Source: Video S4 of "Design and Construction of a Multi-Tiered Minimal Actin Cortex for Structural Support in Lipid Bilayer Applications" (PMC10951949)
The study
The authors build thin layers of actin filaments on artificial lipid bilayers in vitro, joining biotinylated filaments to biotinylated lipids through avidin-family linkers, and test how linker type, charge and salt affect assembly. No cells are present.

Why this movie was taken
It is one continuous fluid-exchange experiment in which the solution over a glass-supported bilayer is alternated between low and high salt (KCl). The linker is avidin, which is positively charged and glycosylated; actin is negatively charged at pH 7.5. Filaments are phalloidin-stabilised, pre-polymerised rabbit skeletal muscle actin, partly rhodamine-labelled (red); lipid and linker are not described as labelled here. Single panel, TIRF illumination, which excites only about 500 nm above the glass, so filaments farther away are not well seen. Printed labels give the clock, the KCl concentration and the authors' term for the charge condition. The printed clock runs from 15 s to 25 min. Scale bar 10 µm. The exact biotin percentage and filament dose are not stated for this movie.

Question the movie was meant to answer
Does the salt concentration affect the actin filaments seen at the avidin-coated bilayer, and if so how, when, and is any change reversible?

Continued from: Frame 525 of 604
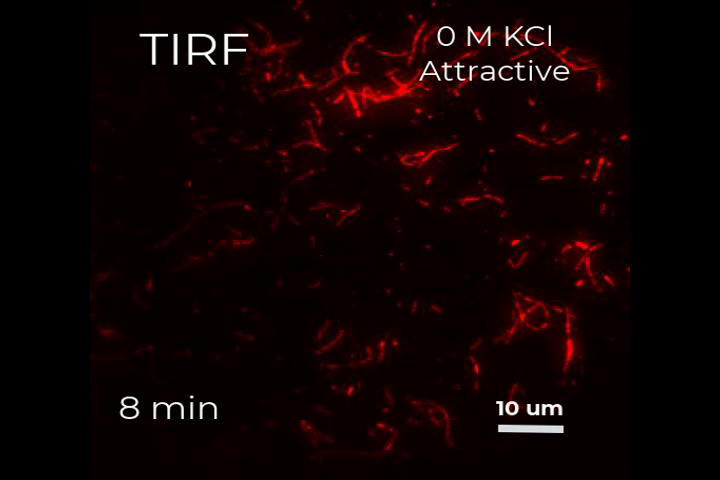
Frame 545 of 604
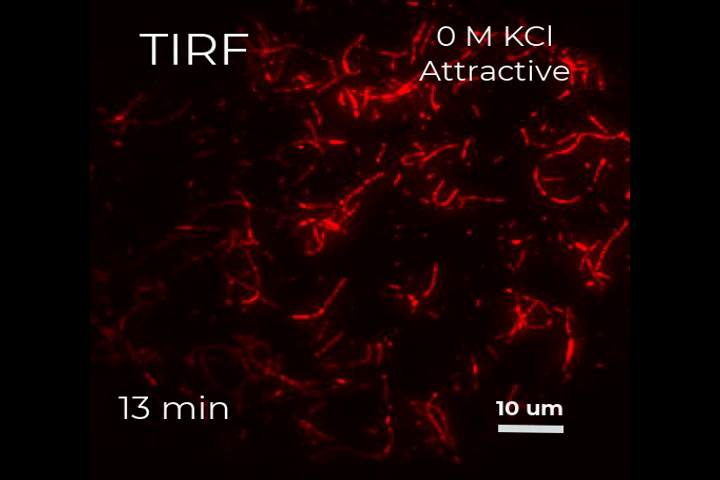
Actin capture at 0 M KCl stays brisk from 8 to 13 min, with little loss, so the recovered avidin-coated membrane is still far from full. A tangle lands on the central V-shaped pair by 9 min. Its blurred upper side sharpens by 10 min into an arm about 8 µm long that then holds, as expected if raised segments are drawn down into the TIRF layer. A hooked filament follows by 10 min, and a bent one about 10 µm long by 11 min. Another surge between 12 and 13 min brings a deep curve and long strands on the right. Tangles arriving whole fit preformed clusters better than bridging at the surface.

Being held still allows rearrangement. The filament that had arched is nearly straight by 9 min, so its middle was probably loosely pinned. The shallow arc, steady since 180 s, loses its shape by 13 min as a new strand appears across it, perhaps because that strand displaced it or its own free part re-pinned.

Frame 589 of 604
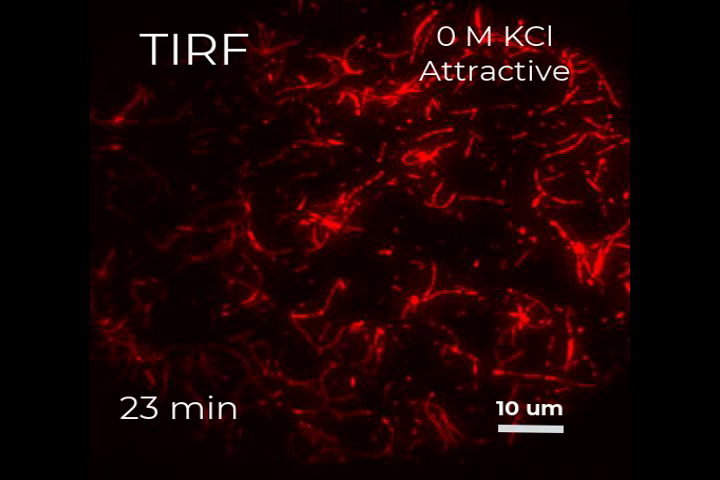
Restored capture at 0 M KCl continues from 13 to 23 min but slows: the area covered by filaments grows about a third as fast per minute as between 8 and 13 min. Fewer filaments left in solution, fewer open sites or overlap with earlier filaments could each explain this. Much of the new actin settles against filaments already held: a thick arm, probably a bundle, joins the branched cluster on the right between 16 and 18 min, a curved filament about 10 µm long meets the upright hook by 19 min, and a straight one of about 16 µm appears near the lower right by 23 min. Parts of the central gap stay sparse, so filament bridging or uneven avidin remain possible.

Some filaments seem firmly pinned, such as the U-shaped hook, which keeps its form throughout. Others still adjust: the deep curve's lower arm straightens between 16 and 18 min, and a short rod that lands beside it by 21 min turns by 23 min, as expected with few attachments.

At 23 min this network covers about as much of the surface as the first one did, against only specks after similar time at 1 M, so salt reversibly gates capture. Release of bound filaments remains untested.

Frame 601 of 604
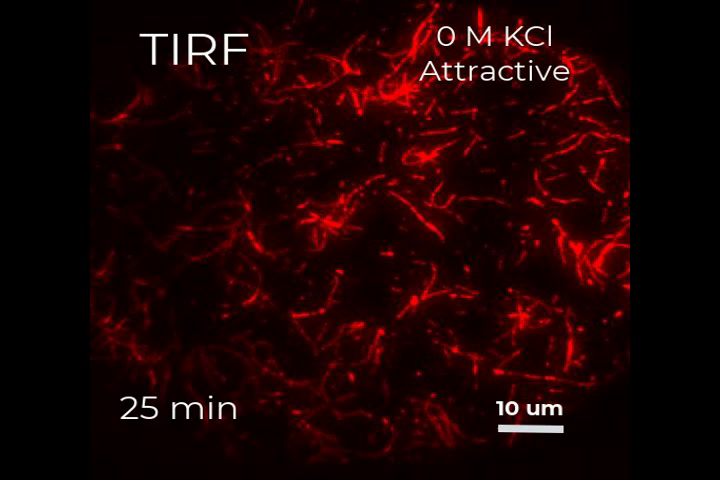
The recovered avidin-coated membrane is still taking up a little actin at 25 min in 0 M KCl, and free sites remain. The sparse central gap, which had gained little, captures a nearly straight filament about 11 µm long between the 24 and 25 min labels, so avidin there can bind actin and the gap is not a dead zone. Near the upper edge, a thick strand and cluster brighten by 24 min, probably as more filaments join or settle closer to the glass. Elsewhere net gain from 23 to 25 min is small, so the slow-down continues; fewer filaments left in solution would explain it as well as a filling surface.

Partly held actin keeps adjusting: a short rod beside the right-hand curve turns by 24 min, an arched filament above the looped tangle straightens by 25 min, and the branched bundle spreads into a curved arm. Part of the lower central V fades, perhaps by lifting.

Across the experiment, low salt permits lasting capture, 1 M blocks it, and low salt restores it. This fits charge bringing actin within biotin's reach, but does not show whether salt detaches bound filaments.

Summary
This cell-free model cortex uses avidin on a fluid bilayer to capture biotinylated, phalloidin-stabilised actin. The membrane is nearly bare at 15 s. At 0 M KCl it holds filaments by 60 s and long ones by 165 s, and builds a patchy network through 23 min with little loss. Filaments often gain visible length from a first contact, probably as further segments are drawn down.

After a bleach card and a fresh clock, at 1 M KCl, rhodamine-actin appears only as specks up to about 3 µm long. About one in six is in the same place at the next clock time, and no network forms by 26 min. After a second bleach and a return to 0 M, the membrane looks blank at 30 s. A branched structure is held by 45 s, long filaments follow by 105 s, and capture continues to 25 min, slowing after 13 min. By 23 min the new network covers about as much surface as the first. Probably, avidin's unscreened positive charge draws actin close enough for biotin to bind; the movie does not show that molecular step.

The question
Yes: salt gates filament capture. The movie answers this clearly for binding and its reversibility, but only partly for mechanism and not for release. Long filaments accumulate at 0 M (frames 45–165), only specks appear at 1 M (frames 229–383), and capture returns at 0 M (frames 473–601). The contrast is evident within about 3 min and lasts over 20 min. It rests on length and persistence, because display brightness differs between phases. Recovery argues against permanent damage or a surface blocked by hidden filaments. That control matters: in the authors' saturation movie, a surface full of bleached actin also shows mainly specks and short rods. Bleaching before each change prevents us seeing whether high salt detaches bound actin, and the grainy rim at 1 M does not settle it, since its grains do not match the earlier filaments. Differences between added batches remain possible, and steric blocking by avidin's sugars is the authors' interpretation, not something visible here.

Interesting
1. Bound filaments lengthen, bend, straighten and pivot at 0 M, and one seems to part into two pieces. This could mean sparse anchors, with loose segments re-pinning, or anchors moving in the fluid bilayer. I am confident of the rearrangement, less so of its cause. Tracking labelled avidin alongside actin, at several biotin densities, would separate these.

2. Many newcomers settle against filaments already held, while neighbouring gaps stay sparse. Avidin may bridge filaments, or be unevenly distributed; chance overlap and preformed tangles also fit. My confidence is low to moderate. Labelling avidin, comparing landing positions with random simulations, and using non-biotinylated newcomers would test it.

3. At 1 M, actin near the surface appears as specks, a few lasting many minutes. They could be fragments, actin stuck at defects or on old filaments, or near ends of longer filaments: in other movies of this study, specks at the glass coexist with filaments seen 15–20 µm above it. The persistence is clear, their identity is not. Imaging above the surface, filament length measurements in 1 M KCl, and a biotin-free control would help; raising salt over an unbleached network would separately test release.

